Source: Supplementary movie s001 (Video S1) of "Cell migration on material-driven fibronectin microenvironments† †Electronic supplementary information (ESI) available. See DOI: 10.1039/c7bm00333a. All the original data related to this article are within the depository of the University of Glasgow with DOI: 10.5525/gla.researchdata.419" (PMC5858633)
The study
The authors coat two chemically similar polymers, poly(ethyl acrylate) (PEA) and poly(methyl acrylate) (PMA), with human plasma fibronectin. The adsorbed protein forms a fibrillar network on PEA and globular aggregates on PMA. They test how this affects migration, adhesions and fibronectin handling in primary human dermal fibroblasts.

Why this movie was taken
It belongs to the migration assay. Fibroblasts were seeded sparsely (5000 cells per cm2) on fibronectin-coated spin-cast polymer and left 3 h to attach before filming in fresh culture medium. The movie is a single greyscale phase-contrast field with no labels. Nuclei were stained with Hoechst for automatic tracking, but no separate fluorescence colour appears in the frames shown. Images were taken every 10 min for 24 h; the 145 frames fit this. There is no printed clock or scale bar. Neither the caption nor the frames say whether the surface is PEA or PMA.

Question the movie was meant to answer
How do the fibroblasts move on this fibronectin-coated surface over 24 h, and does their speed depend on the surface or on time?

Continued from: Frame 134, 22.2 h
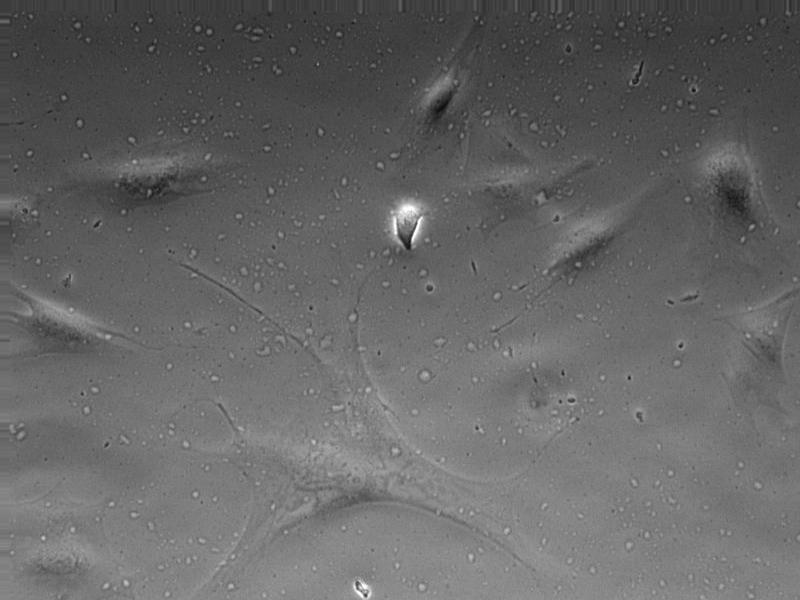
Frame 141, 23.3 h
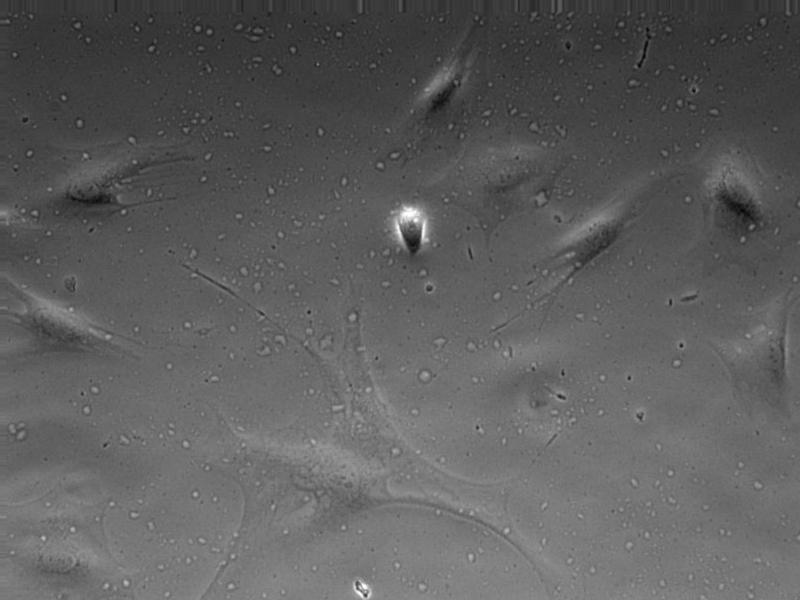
The weakly attached cell runs through a whole attachment cycle in about an hour. It re-forms two anchors by 22.3 h, so the single-anchor recoil at 22.2 h did not lead directly to rounding. It then stretches and swings into a spindle with a long tapered end at 23.0 h. Ten minutes later it is a sphere, and by 23.3 h it has one point again. Slow stretching followed by sudden collapse fits contractile load that builds until an adhesion fails, not mitosis.

The upper spindle cell near the left margin clearly translocates. Its body moves toward the field's edge, leaving several fine parallel processes behind, probably retraction fibres at slowly released rear adhesions.

The central flat cell withdraws its hooked left arm and thin right-hand strand, and the left half of its dense lower arc fades as the body flattens there; its earlier drift has paused. Its flat neighbour near the weakly attached cell exchanges pointed arms for a broader sheet. The fingered cell's body draws slightly away from its lower fingers, so some may be retraction fibres rather than a new front.

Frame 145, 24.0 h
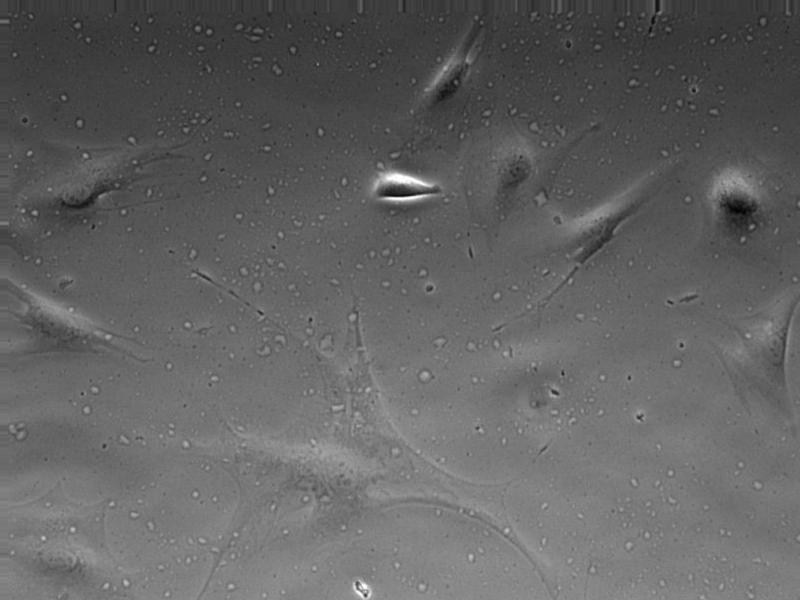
The weakly attached cell rebuilds its grip once more instead of dividing. Its single point becomes three corners by 23.5 h, then a spindle by 23.7 h that keeps a blunt end and a tapered end pointing at its flat neighbour through 24.0 h. It stays thick, so its adhesions probably still bear little spreading.

The fingered cell loses most of its lower fingers, leaving one long strand behind a narrowing body. This favours retraction fibres and a trailing rear over the new front I considered at 21.7 h. The flat neighbour gathers around a denser body and thins one arm to a tipped strand, while the cell nearest the right margin pulls into a dome, both consistent with contraction.

The upper left spindle spreads a thin sheet toward the field's edge, its fine processes still behind. The central flat cell stays put for now as its long upper-left process fades near the body, perhaps breaking. Over 24 h, then, cells differed more in pace and timing than in whether they moved: a few translocated fast in bursts, while the central and elongated cells crept. With the polymer unidentified, surface dependence cannot be judged.

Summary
These fibroblasts move by gripping fibronectin, pulling with actomyosin and releasing old anchors; how grip, pull and release balance differs strikingly between cells in one field. In the first 2 h, shape changed more than position. The stellate cell then migrated, became Y-shaped and had mostly left by 12.7 h. The lower-left spindle translocated mainly between 8 and 17.7 h, then slowed sharply near the field's edge. The cell right of the central one first moved toward it until about 8 h, reversed, advanced fastest between 15.7 and 19.5 h, and stalled as its leading arms failed. The upper-left cell domed at 17.7 h, respread by 19.5 h and moved toward the field's edge, fastest after 21.7 h. The broad central cell exchanged arms and margins while its body crept nearly a tenth of the field width between 12.7 and 21.7 h; the elongated cell crept a similar distance along its process from 8 h on. The weakly attached cell rounded near 0.7, 7.2, 11.3, 16.2 and 23.2 h and regained grip each time. I saw no division among the cells I followed. Adhesions, myosin and fibronectin were unlabelled, so the mechanism is inferred.

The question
The movie answers this partly. The fibroblasts move intermittently and unequally: a few translocate in bursts along their long axis, while others creep or mainly reshape in place. The lower-left spindle covers nearly a fifth of the field width between 5.0 and 17.7 h and then only a few per cent of it by 24.0 h. The cell right of the central one is fast until 19.5 h and slow afterwards, while the upper-left cell covers about a tenth of the field width in the last 2.3 h. Individual speed therefore changes with time, but these changes are not synchronised, and about ten cells reveal no population trend. Surface dependence is not answered: the polymer is unidentified and there is no comparison.

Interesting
First, the weakly attached cell repeatedly stretches, collapses and reattaches without dividing. From 7.2 h on, its four collapses bring it back to nearly the same spot, within about half a rounded cell's width, so an unseen anchor may survive there. Its adhesions may form but fail to mature under load. The cycle is certain, the cause only plausible; an intrinsic defect or poor local fibronectin could also explain it. Paxillin imaging with traction force microscopy, plus mild myosin inhibition, would test this.

Second, cells leave material behind: a tail end parts at 0.5 h, a leading tip crawls on and separates between 20.2 and 20.5 h, and the central cell's upper-left process survives as an isolated strand at 24.0 h. Tip adhesions may outlast the thin membrane behind them. I am fairly confident of the first two, less so of the third, because flat connections can be invisible. Membrane, integrin and fibronectin labels would show what remains.

Third, the upper-left cell domes as a neighbour spreads nearby and repolarises later, possibly contact inhibition of locomotion, first described in chick heart fibroblasts (PMC4761371). Confidence is low, since this is one encounter and its first escape direction reversed. N-cadherin is needed for this response in neural crest cells (PMC5988567), so many scored collisions against isolated controls, with and without N-cadherin knockdown, would test whether it acts here.

